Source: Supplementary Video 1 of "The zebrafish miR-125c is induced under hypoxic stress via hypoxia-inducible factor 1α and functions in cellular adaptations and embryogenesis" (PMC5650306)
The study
The authors study the microRNA miR-125c in zebrafish ZF4 cells and embryos. To raise its level, they inject miR-125c mimics (5 or 10 µM; dose for this fish not stated) into one-cell-stage embryos and examine later development.

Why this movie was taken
It belongs to the touch-evoked response assay at 3 days post fertilization, in which injected and wild-type larvae are compared. The tail is touched with an insect pin, here the dark rod entering from the left, and the larva's movement is recorded. Single panel, ordinary transmitted light through a dissecting microscope, no fluorescent marker. The file has 100 frames, about 48 of them distinct. Frame interval and scale are not given, and no clock is printed.

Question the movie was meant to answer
How does a miR-125c-injected larva move, if at all, when its tail is touched?

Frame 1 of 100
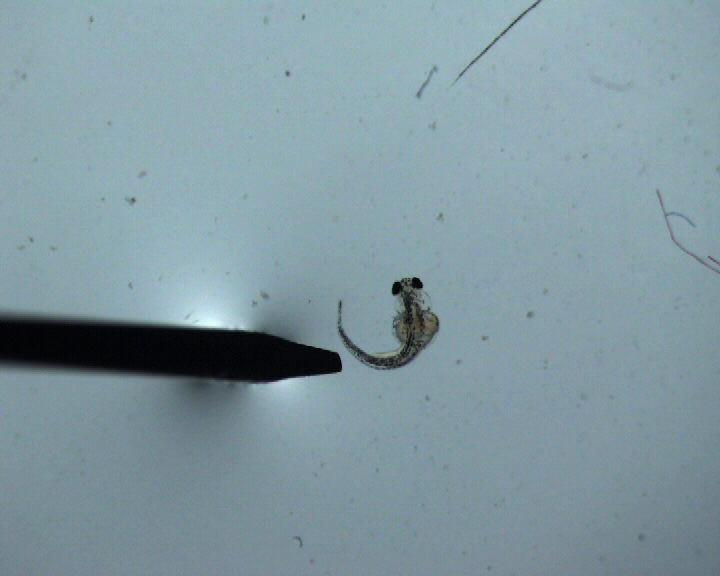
The system is the larva's touch-escape circuit and the body it has to move. In wild-type larvae of about this age, mechanosensory neurons in the tail skin, largely Rohon-Beard cells, send touch signals into the spinal cord. Interneurons there and in the hindbrain, including the Mauthner cells when recruited, drive motor neurons, and the trunk muscle on one side contracts into a fast bend. Alternating left-right contractions then swim the fish away. The pin tests the whole chain, from skin to muscle, plus a body shape that can turn contraction into thrust.

That shape is already abnormal. The trunk and tail form a deep hook, bent through about 190 degrees from head to tail tip, whereas a resting wild-type larva is nearly straight. The pale yolk extension, a ventral structure, lines the inside of the hook although both eyes face upward, so the trunk is probably twisted behind the head and the hook is partly a ventral curl. One frame cannot separate a fixed axial deformity from an active bend; if the curve persists at rest, deformity becomes likelier. The eyes are densely pigmented and melanophores line the trunk, so pigment cells have differentiated despite the bent axis. The yolk is still bulky, and a clear bulge between it and the head is probably fluid around the heart, though this view cannot confirm oedema. The pin lies beside the outer curve of the tail, with contact uncertain, and no response can be judged yet.

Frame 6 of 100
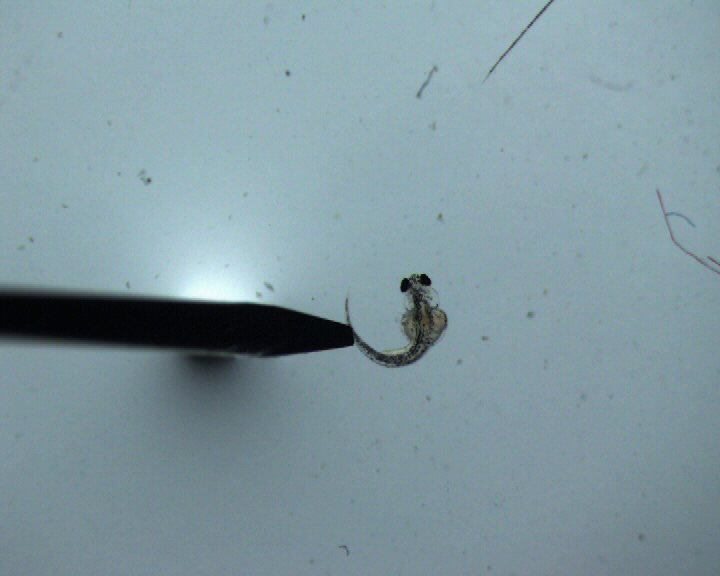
The pin now touches, or very nearly touches, the outer side of the distal tail, so the skin endings there have probably been stimulated, but no escape bend follows in these frames. The larva moves only slightly away from the pin. Head, yolk and tail shift together by about the same amount, and the hook keeps its shape. Muscle-driven escape should change the body's curvature, so this looks like passive displacement by the pin or by the water it stirs; loose fibres nearby drift too.

The persistent curve makes a fixed axial deformity likelier than a momentary bend, though a sustained contraction is not excluded over so short an interval. The missing response does not yet locate a fault: the touch may have been too light to reach threshold, or sensory, spinal or muscle function may be impaired. With the frame interval unknown, a very brief twitch could also fall between frames.

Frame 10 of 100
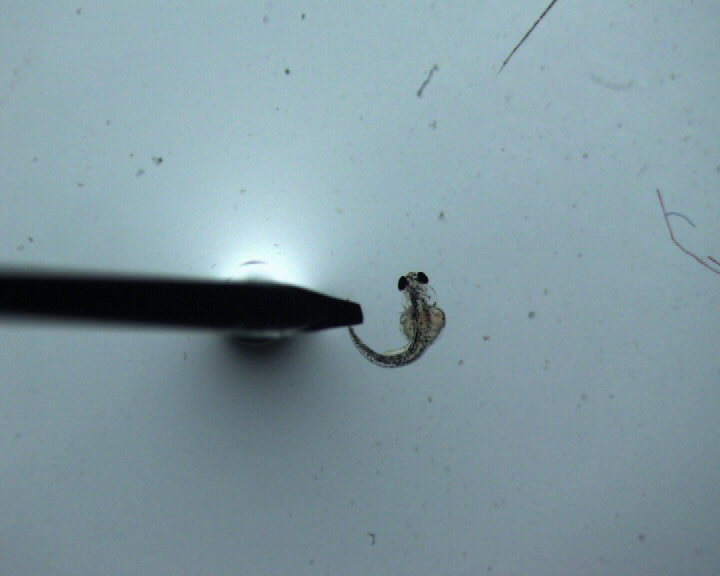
The larva still gives no visible escape: neither the trunk nor the visible tail bends, and the head does not turn away, although the pin has advanced across the distal tail and now hides its tip. The body drifts very slightly back toward the pin as a unit with its hook intact, which fits water movement better than a muscle-driven swim.

The tail is not pushed inward as the pin crosses it, so the pin may be sliding over the skin or lying above it in the water. This weakens the earlier inference that the skin endings had probably been stimulated, because overlap in this view does not prove contact. If sensory neurons were activated, their signal has not produced a visible trunk contraction; a small twitch of the hidden tip could be missed. The unchanged curve adds modest support for a fixed axial deformity, but the silence still cannot be assigned to skin, nerve or muscle.

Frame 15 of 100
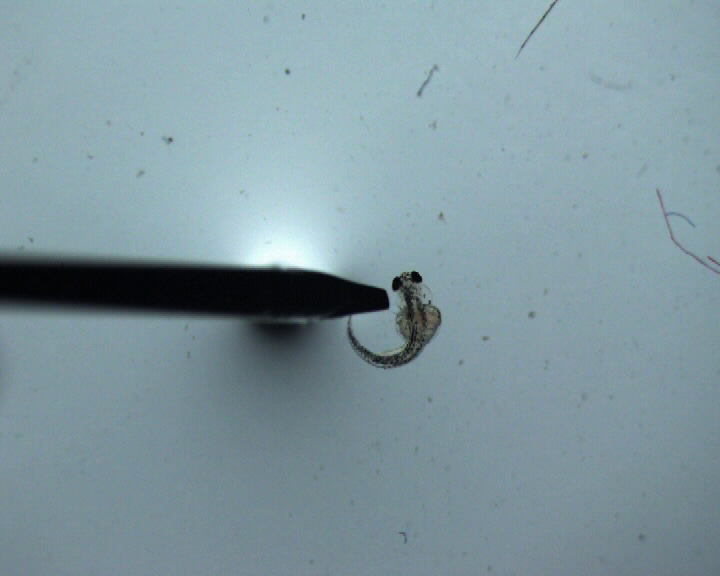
The larva still shows no escape response, even though the pin has passed over the distal tail into the hollow of the hook and its end now lies close to the head and yolk. Head, yolk and tail move slightly back toward the pin, with only a slight tilt, and the hook keeps essentially the same curve. No fast bend or left-right swimming sequence is visible.

The body drifts against the pin's advance, so the pin is not pushing or dragging it. This further favours the pin lying above the tail, with little or no force reaching the skin endings. Loose fibres drift the other way, so if water carries the larva, the flow probably differs with depth; a weak contraction is not excluded. The pin's approach to the eye also evokes no visible startle, but that is not a controlled visual test. A fixed deformity remains the likelier reading of the hook, and paralysis cannot be concluded without clear contact.

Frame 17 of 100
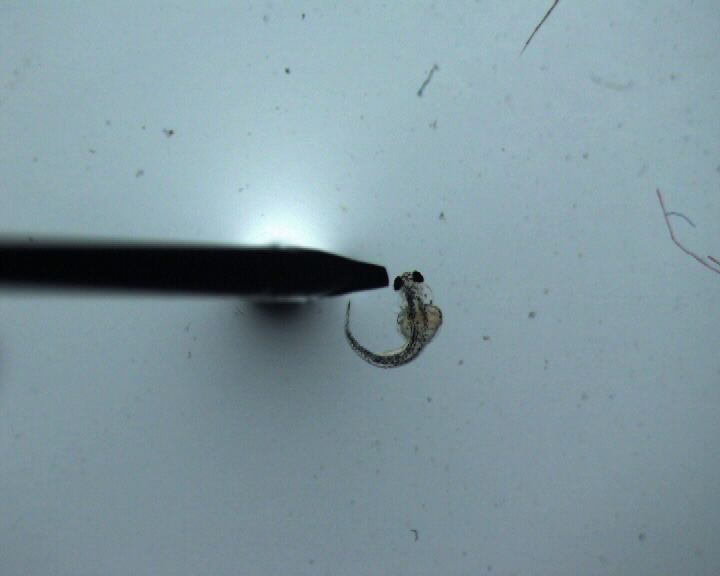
The larva still makes no escape bend or swimming stroke as the pin slides sideways toward the head and uncovers the tail tip. The tip was hidden earlier, so a small bend there could have been missed; it now appears as a slender, smoothly tapering continuation of the hook, with no sharp bend left behind, although a brief twitch under the pin remains possible.

The tail is not carried along with the pin, which fits weak or absent contact and little force on the skin endings. Head and yolk shift minutely one way and the distal tail the other, so the hook may have opened very slightly. Water stirred by the pin could flex a compliant tail this much; a weak contraction is possible, but the change is too small to count as a response. The pin's end now lies beside the near eye, still without a visible startle, so where any fault lies remains open.

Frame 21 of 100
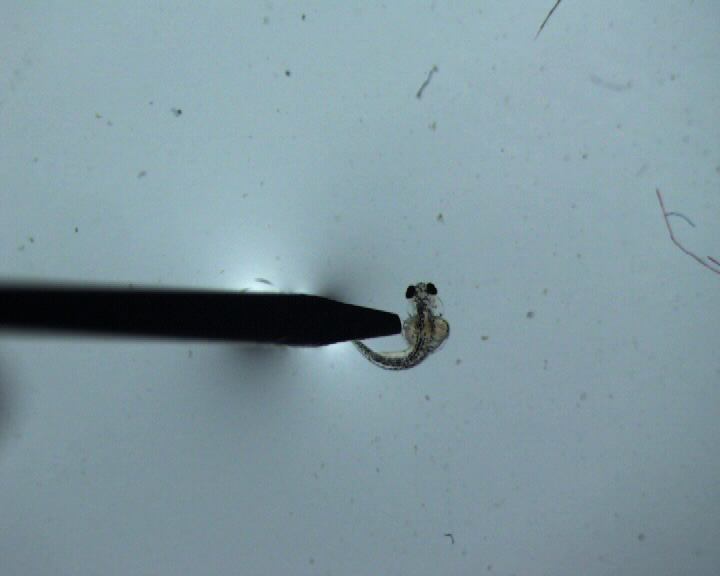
The larva still launches no visible escape, but it is displaced more than before, in a way that looks mostly passive. The pin first overlaps the near eye with the head still, then sweeps tailward to the yolk's flank. Only during that sweep does the body shift away from the pin shaft and toward the trunk bend. The head travels about a tenth of a body length, while the yolk and the visible trunk bend move about half as far in much the same direction. The whole animal is therefore carried and slightly turned, with no obvious change in the hook.

This timing and direction fit a push from the pin or the water it stirs, as loose debris also moves. A weak contraction of the anterior trunk is possible, but no strong bend or swimming stroke follows.

If the pin touched the head skin, trigeminal sensory neurons would carry the signal, not Rohon-Beard cells (PMC4904276). In wild-type larvae that route can also trigger escape, but contact here is unproven. The distal tail is hidden again, so a small twitch there could be missed.

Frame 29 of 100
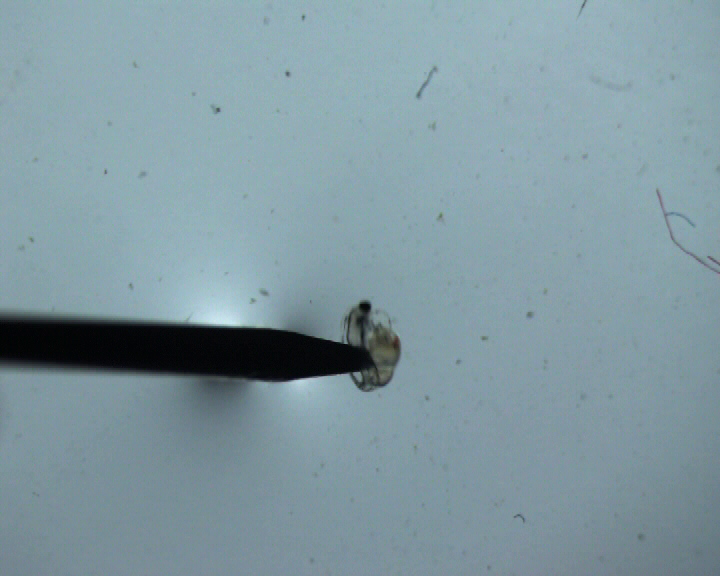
The larva now changes posture abruptly, which is either its first active response or a roll forced by the pin. While the pin is drawn back and swept tailward, the body keeps its hook and drifts slightly with it. Then, within one recorded step, the pin comes to overlap the trunk behind the yolk and the larva lies on its side, with one eye showing and the yolk facing away from the pin. The dark line of the trunk or tail now lies close along the head and yolk, so the body looks more tightly curled.

Nearby debris moves little and mostly the other way, so stirred water alone is unlikely. A touch-evoked contraction of trunk muscle is possible. However, the larva also blurs out of focus, as it would if the pin pressed or levered this rounded body over; in the paper's other movie, a straight larva tilts under the pin without swimming. The roll itself also exaggerates the curl. If the bend is active, at least one sensory-to-motor path works, and the deformed axis is not rigid.

The side view shows a clear sac beside the head and yolk, strengthening the case for pericardial oedema; a reddish patch at the yolk margin is possibly pooled blood.

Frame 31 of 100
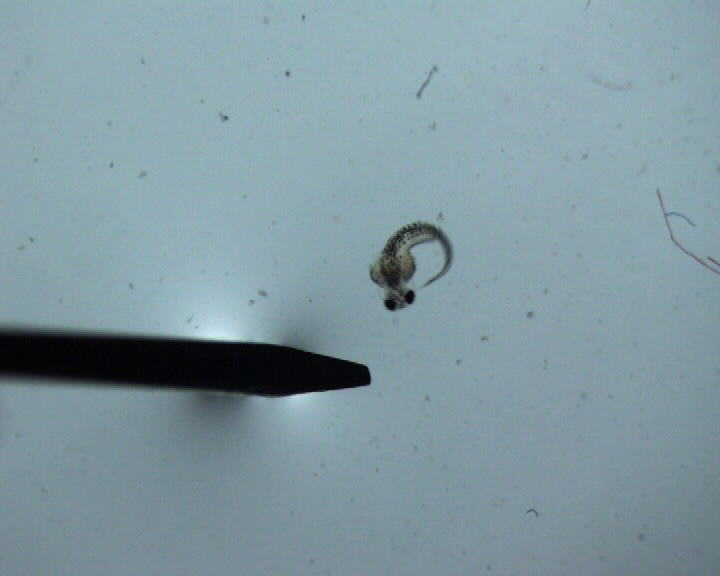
The larva now moves away under its own power, so the touch circuit works at least in part. It clears the pin by roughly its own curled length, turns about halfway round so that its head points back toward the pin's side, and rolls to show both eyes. The pin moves the opposite way, and nearby debris shifts far less. A push or stirred water therefore explains this poorly, and the previous note's lever explanation becomes unlikely, at least as the whole cause. Some touch-sensitive neurons probably drove spinal motor neurons and trunk muscle, although these frames skip the tail strokes and do not show which skin was touched.

The tail is still hooked after leaving the pin, supporting a lasting axial deformity, though it may also be actively bent here. Such a curve would probably direct thrust into turning rather than straight escape. With no clock, speed and latency cannot be judged.

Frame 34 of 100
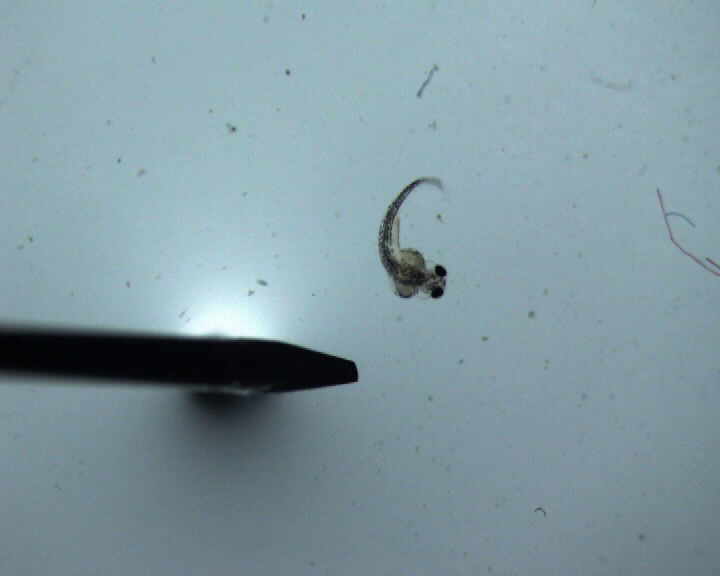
The larva keeps moving under its own power with the pin clear of its body, so its motor circuit is still active after the stimulus. The head swings through about a fifth of a turn to point away from the pin's side, while the yolk region shifts only slightly, making this mostly a turn on the spot. The tail opens: its tip, which lay beside the head, now sits far from it and is blurred, probably because it is still sweeping.

The trunk and middle tail open wider than the hook the larva held before it responded, so the separation of head and tail tip rises to about half the body length from little more than a third at rest. Elastic recoil alone should stop at the resting hook. Muscle on the convex side probably contracts too, although momentum or water load could carry the tail past rest. The stroke may therefore be alternating about a bent midline. The body still curves the same way without straightening fully, so a lasting axial deformity remains likely and would favour turning over forward thrust. A thin-walled clear bulge on both sides behind the eyes further supports pericardial oedema.

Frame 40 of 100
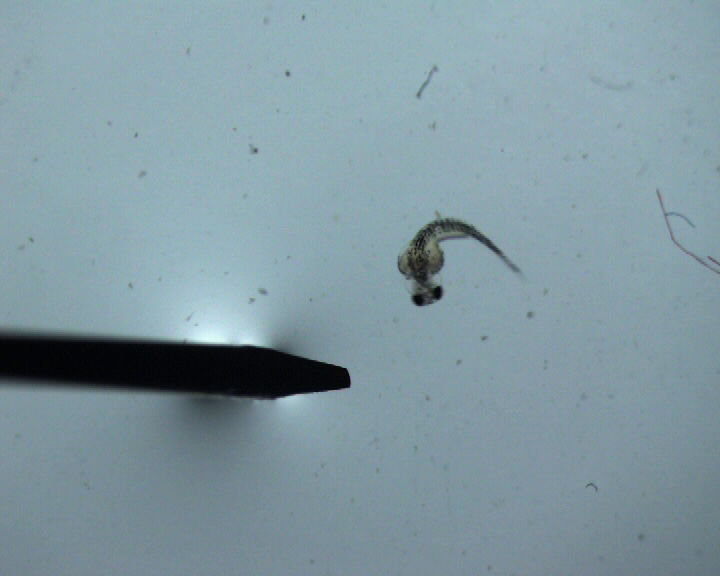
The larva is circling on the spot rather than escaping, so its spinal motor circuit and trunk muscle stay active but produce little travel. With the pin clear of its body, it first reverses its heading and curls until the tail tip lies near the head, then turns a further third of a turn as the tail opens. The yolk strays by only about a head's length, while the blurred tail tip shows that the tail is still sweeping.

The opening turns go toward the concave side; the direction of the first reversal cannot be told from its end points. The tail swings from tighter than the resting hook to about 50 degrees straighter than it, so muscle on both sides probably works, bending the body to and fro about a curved midline without reaching the opposite side. Both eyes face upward while the pale yolk extension lies along the concave side, so the trunk is probably twisted behind the head and the curve is partly ventral. Such a bend would steer thrust into rotation. Unequal left-right drive is an alternative, as are inner-ear defects, which cause circling in other zebrafish (PMC10151581). Total paralysis or complete touch insensitivity is now unlikely; poor steering and propulsion fit better.

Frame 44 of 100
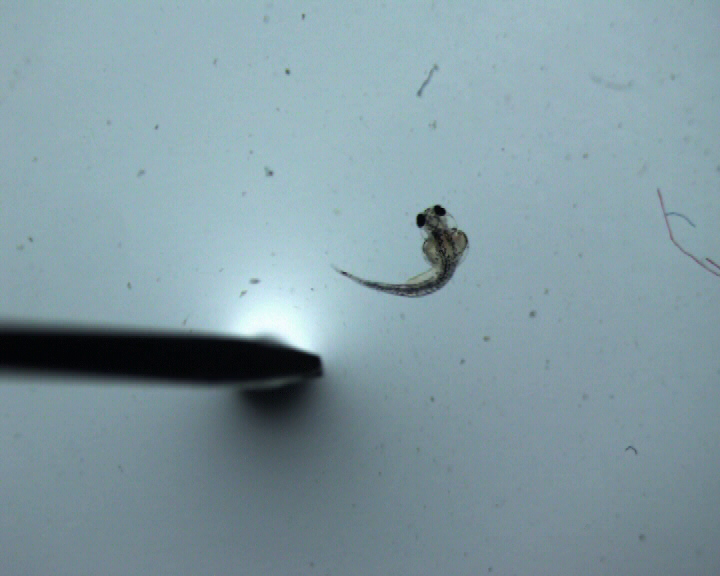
The larva repeats its curl-and-open cycle with no new visible touch, so its spinal motor circuit is still driving trunk muscle after the stimulus. It first turns about a quarter toward the concave side, curling until the tail tip almost reaches the head, then turns about a third more as the tail swings wide open. The head has reversed direction, yet the yolk has shifted by less than a head's length, so the contractions still yield rotation rather than escape.

When the tail opens, its distal part becomes nearly straight, while a bend remains just behind the yolk. This suggests that the lasting deformity sits mainly in the trunk, and that the distal tail bends and recovers freely. Such a trunk bend would probably angle each stroke's thrust to one side. The body again opens about 50 degrees beyond its resting hook, which makes absent contraction on the convex side less likely, although no truly opposite bend is caught and weaker contraction there remains possible. The tail tip is now sharper, perhaps because of a pause between strokes.

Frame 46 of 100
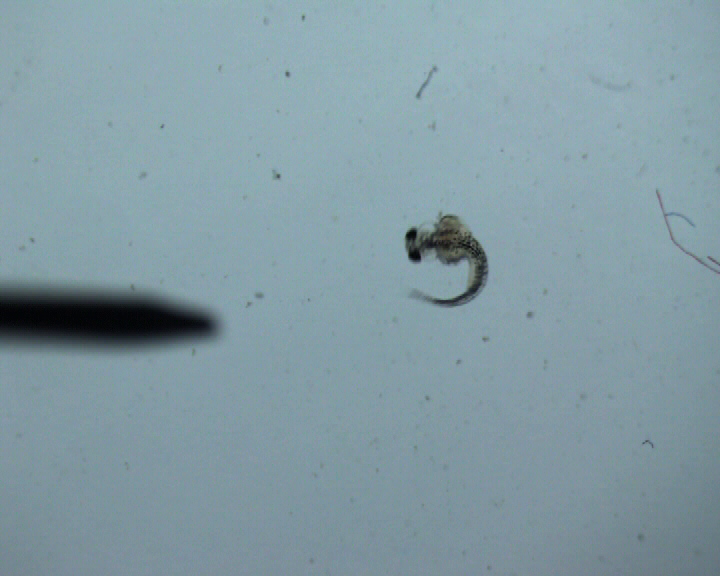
The larva starts another curl on the concave side as the pin leaves the water, so its spinal motor circuit and trunk muscle are still active with the mechanical stimulus being removed. The dark and bright halo where the pin met the water surface has gone, while nearby debris shifts only a little. Stirring from the withdrawal therefore cannot easily explain a turn of about a fifth of a revolution and a tail sweeping round below the head, though it may have given fresh sensory input.

The distal tail, nearly straight before, now continues the trunk's curve, bringing the total bend back to about that of the resting hook. Elastic recoil could account for part of this closing, but the blurred tip shows that the tail is still moving, so contraction on the concave side is probably carrying it on. The yolk again hardly changes place, and no bend to the other side appears. Persistent drive with little travel fits poor conversion of contraction into thrust better than failed sensation, but unequal left-right drive remains possible.

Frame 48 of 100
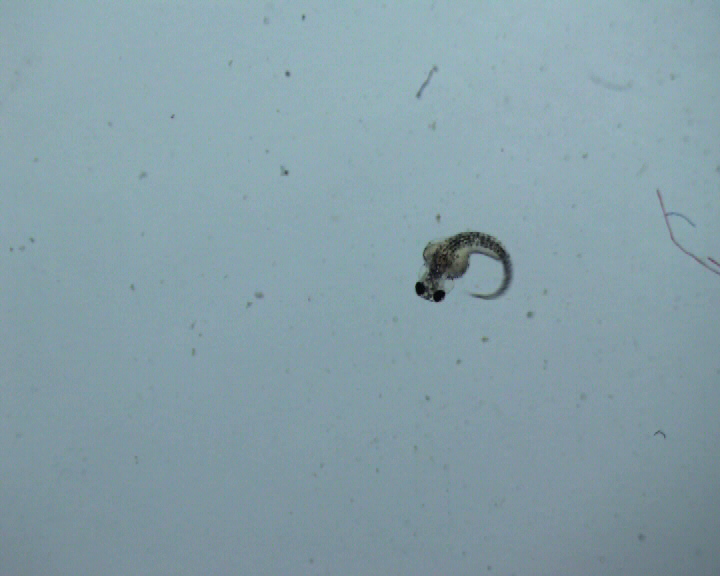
The larva completes the curl it began as the pin was withdrawn. Its trunk muscle is still being driven with the pin gone from view, so the activity no longer depends on ongoing contact. The head swings about a sixth of a turn toward the concave side while the tail end keeps much the same direction, so the body tightens rather than simply rotating as a fixed hook. The tip now lies near the head, and the total bend passes the resting hook by about 40 degrees, which needs muscle rather than recoil. Some floating particles drift together by a small amount, but such a current would carry the larva along, not deepen its bend.

Motor neurons on the concave side are probably still firing, either as the tail end of the touch-evoked bout or as a fresh bout set off by water stirred in the withdrawal. The yolk shifts only a short way, and again no opposite bend is caught. This adds another turn to the circling pattern without separating deformed-axis steering from unbalanced left-right drive.

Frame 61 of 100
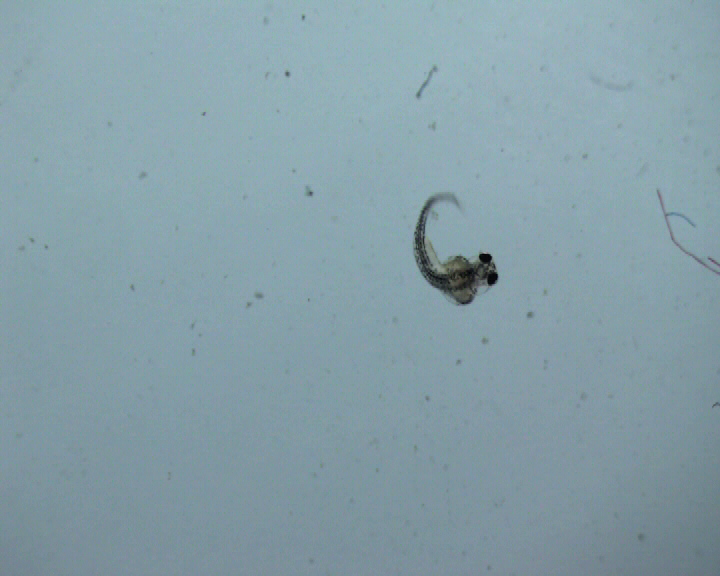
The larva's motor circuit keeps driving trunk and tail muscle with the pin absent throughout, giving at least two more curl-and-open cycles. Its heading turns through about one and a third circles toward the concave side, assuming no reversal between frames, yet the yolk moves less than about a head's length. Floating debris creeps toward the larva and then stalls, and cannot explain the tail's repeated closing and opening. The activity could be a prolonged touch-evoked bout or new bouts prompted by moving water. Normal spinal cords of this age can generate swimming episodes lasting several seconds (PMC7029186), so persistence alone is not abnormal; without a clock, its duration cannot be judged.

At its widest opening the tail becomes gently curved, about 50 degrees straighter than the resting hook, and at its tightest it bends about 50 degrees beyond it. The strokes therefore swing to both sides of the resting shape, which weakens the case for muscle working on one side only. When the tail opens, the pale yolk extension shows along the concave side while both eyes still face upward, supporting a trunk twisted relative to the head, with its belly partly inward. A twisted, partly ventral curve would help explain the circling.

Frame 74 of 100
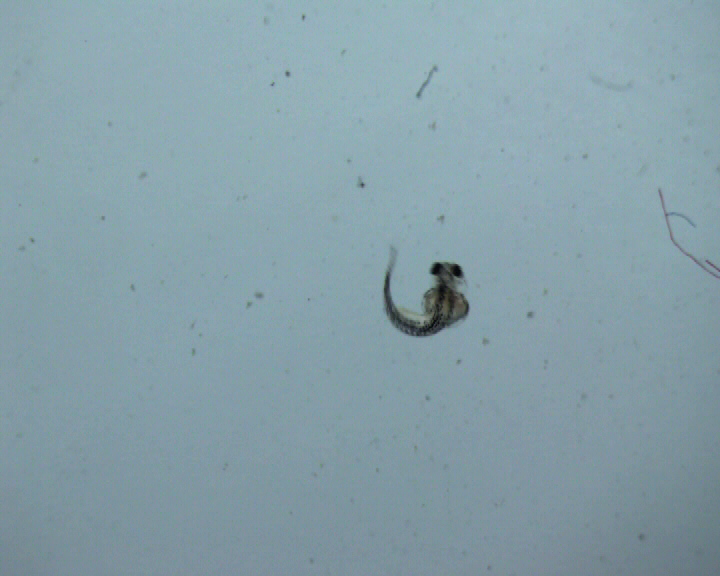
The larva circles on without the pin, so its spinal circuit is still driving the trunk muscle. Its heading passes in turn through about one and a quarter revolutions, always toward the concave side, which strengthens the no-reversal assumption. The yolk now loops more widely, over about a third of a body length, but still goes nowhere. Nearby debris creeps past while bobbing to and fro, probably pushed by the sweeping tail, so the strokes do move water and a current does not drive them.

The tail opens, curls until its tip reaches the head, opens again and starts to close. During opening the bend lies farther down the tail and its tip is blurred; then the tail straightens and a bend re-forms behind the yolk. This sequence could be a bending wave passing tailward, as in normal larval swimming, but normal larvae beat their tails mainly at 20 to 40 per second (PMC7029186). With the head turning a seventh to a third of a circle between recorded views, successive postures may belong to different strokes.

The widest opening is some 60 degrees straighter than the resting hook, beyond what recoil would restore. No opposite bend appears, and the yolk extension again faces the concave side. A twisted axis biasing otherwise working strokes remains likely, though unequal drive and missed strokes are not excluded.

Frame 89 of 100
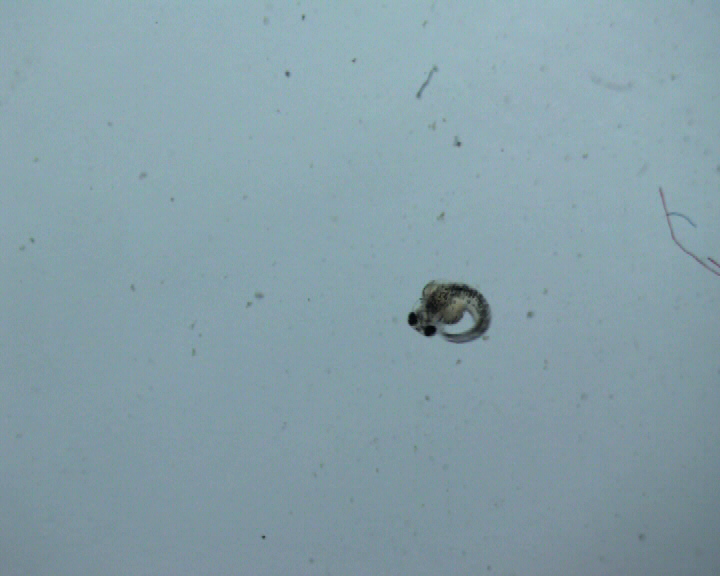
The larva's spinal circuit keeps producing strokes, with the tight curl returning undiminished and no sign yet of the motor drive or muscle failing. From the open hook, the larva curls, unfolds to its widest, then returns to nearly the same posture and heading before curling again until the tail tip reaches the head. The heading advances by nearly one and a half turns toward the concave side, while the yolk stays within roughly a head's length or so of where it was.

This curl returns after about one full turn, but the tight curls seen earlier were separated by anything from half a turn to most of one. Posture is therefore not locked to heading, and the recorded views are too sparse to give the true stroke rhythm. The head keeps turning toward the concave side while the tail unfolds past its resting hook, which simple recoil does not explain. Rhythmic spinal drive acting through a persistently biased body axis fits this well. The yolk extension again lines the concave side, supporting the twisted-trunk reading.

Even at its widest opening, no opposite bend appears. Two larger jumps in heading interrupt the series, so a brief counter-stroke could be hidden there, and unequal left-right drive or muscle strength remains possible.

